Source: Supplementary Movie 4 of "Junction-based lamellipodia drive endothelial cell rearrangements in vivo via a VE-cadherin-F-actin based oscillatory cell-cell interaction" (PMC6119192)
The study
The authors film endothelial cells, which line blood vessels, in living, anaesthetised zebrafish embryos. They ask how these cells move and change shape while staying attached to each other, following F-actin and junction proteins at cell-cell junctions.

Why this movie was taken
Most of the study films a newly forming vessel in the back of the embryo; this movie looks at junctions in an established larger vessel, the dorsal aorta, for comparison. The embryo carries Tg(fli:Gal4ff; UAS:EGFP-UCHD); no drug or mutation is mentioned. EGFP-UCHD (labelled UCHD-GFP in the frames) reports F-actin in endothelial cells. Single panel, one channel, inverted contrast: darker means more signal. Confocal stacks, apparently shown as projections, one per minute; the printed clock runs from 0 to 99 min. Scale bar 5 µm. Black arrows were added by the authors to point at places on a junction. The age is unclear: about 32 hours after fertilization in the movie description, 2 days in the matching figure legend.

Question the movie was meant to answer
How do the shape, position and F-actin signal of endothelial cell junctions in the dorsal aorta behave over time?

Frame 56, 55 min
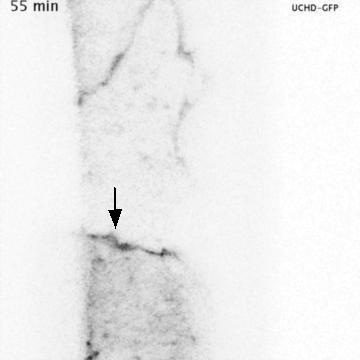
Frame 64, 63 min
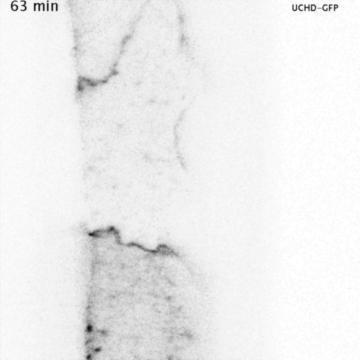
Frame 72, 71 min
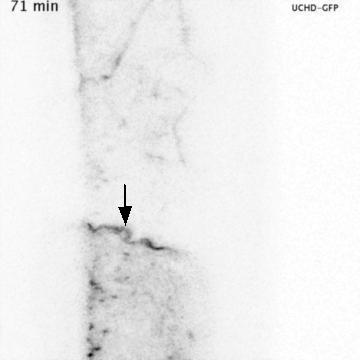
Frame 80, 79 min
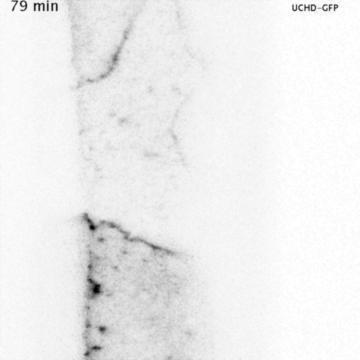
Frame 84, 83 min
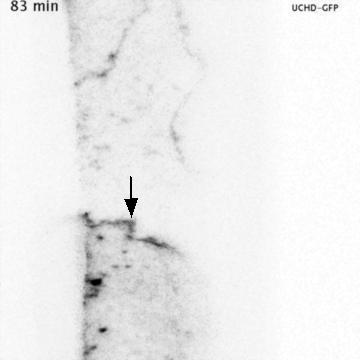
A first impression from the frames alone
The two ends of one cell may advance out of step, like an inchworm. SEEN (by eye on the contact sheets, roughly ±0.4 µm): at the vessel's side the upper border moves about 3 µm away from the lower contact between about 56 and 65 min, then nearly stalls. The lower contact moves little from 48 to 63 min, then follows by about 2-3 µm between 65 and 79 min. The upper cell's side length therefore rises from about 20-21 µm to about 23 µm and returns to about 21 µm. The notes record each border's moves separately, not this delay. KNOWN: single crawling cells can extend the front and then retract the rear. INFERENCE: the upper cell may stretch forward with its front junction, after which the lower cell's protrusions, or tension in the upper cell, bring the rear contact along, moving a sealed chain of cells in steps. Uniform drift cannot change the spacing. One cycle could still be chance, or curvature at the vessel's side could distort it.

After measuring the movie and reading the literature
Aortic cell's two ends step at different times
At the very side of a zebrafish aorta, the front border of one cell moved ahead and the border behind it caught up minutes later, but this was clear for one cycle in one cell, was lost about 1.3 µm further in, and is better read as each border stepping locally than as the whole cell inching along.

This is one cell, one movie and one clear cycle, and no other movie opened (0 of 4) can repeat it. Tension, cell ownership and 3D shape are untested.

The cell lies in the side wall of the dorsal aorta, marked for F-actin, between an upper and a lower border that both travel upward by roughly 7-9 µm in 100 minutes. The first reader saw the upper border advance first and the lower catch up later.

At the outermost 0.6 µm that is right. The upper border advances 3.0 µm between about 50 and 65 min and then nearly stalls; the lower waits until about 62 min and advances 2.9 µm by 80 min. Spacing goes 20.6, 23.1, 21.2 µm, and raw kymographs show both advances.

It is not the length of the whole cell. The full rise and return appears in 1 of 6 strips and weakly in a second. At 1.3-3.2 µm the spacing rises but scarcely returns. At 3.2-5.8 µm it falls by about 2 µm instead of rising.

Close-ups suggest why. From 46 to 57 min the upper border is forked, with a forward contact about 2.3 µm ahead of the old one, which then fades. Part of the outermost "extension" is therefore hand-over between contacts, although a real advance of about 2.2 µm occurs slightly further in. F-actin fills the corner at 62-65 min. The lower border's steps carry dark forward tips, suggesting protrusion by the lower cell; that is inferred. Curvature at the silhouette may add to the effect.

Are the borders coupled? Lagged correlation gives p 0.06-0.62. Following steps are 4 of 4 in the outermost strip, but 3.3 are expected by chance. Two results lean the other way: anticorrelated positions (-0.40) and rise-and-return p 0.04, both in the outermost strip only. A planted full coupling was found in 6 of 6 runs per strip, but a half-strength one in only 7-18 of 24. Strong steady coupling is thus unlikely; weak or single-event coupling remains possible.

The paper already describes such steps, one junction at a time. Its Fig. 3 kymograph of this movie uses the lower border only, and it suggests that forces act locally. A nearby result is pulsed, unequal movement of both junction poles in emerging aortic stem cells. What is left as new is a single joint trace.

Verdict: a real, local delay, most simply ordinary junction stepping at two borders. The inchworm is not supported; a relay is not excluded and needs many cells in 3D.

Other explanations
1. Whole-cell inchworm, rear pulled after the front: about 10%. For: order, size and delay at the outer edge; anticorrelation -0.40. Against: full pattern in 1 of 6 strips, opposite rise in 2 of 6; no significant lag; F-actin-rich forward tips at the lower border. Tension untested.

2. Mainly projection at the curved vessel side: about 15%. For: the upper border runs along the silhouette in frames 49-58, and the clear cycle is only at the silhouette. Against: the upper border also advances about 2.2 µm at 0.5-2.3 µm in. Needs 3D data; not excluded as a large contributor.

3. Uniform drift: about 1%. It cannot change spacing or make strips disagree. A landmark check on the right was inconsistent, so drift itself was not measured.

4. Tracker error: contributes 1.4 µm of the outermost upper jump (branch hand-over), but both advances are visible in raw kymographs. About 4% as the main cause.

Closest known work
PMC6119192 (source, opened in passages): nearest. Same: forward JBL steps with double junctions and F-actin, in this very movie. Differs: one junction at a time. Left as new: only the joint trace of two borders of one cell, one cycle.
PMC6105311 (opened in passages): at about 48 hpf in the zebrafish aorta, anterior and posterior junction poles of emerging blood stem cells move unequally and close in pulses of about 40 min. Same: spacing of two poles in the same vessel. Differs: constricting, exiting cells.
PMC5738342 (opened in passages): elongated cultured endothelial cells make large JAIL at leading and trailing poles. Differs: in vitro; no front-rear delay in the passages read.
PMC7380942 (opened in passages): front cycles, then a wave triggers rear retraction in single cancer cells. Same order; differs in having no sealed neighbours.
Ten searches (25-28, 30-33, 37) found no closer title or opening; that is a limited search.

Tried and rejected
Wide-window averages nearly erase the excursion (23.9, 24.0, 23.2 µm). First tracker lost the lower border after 83 min and was replaced. Landmark drift ambiguous. Lag correlation, step-following and re-pairing found no coupling that survives six strips. Positive control: good for full coupling, weak for half-strength. DLAV rings rejected as repeats, as their ends are not the two ends of one cell.

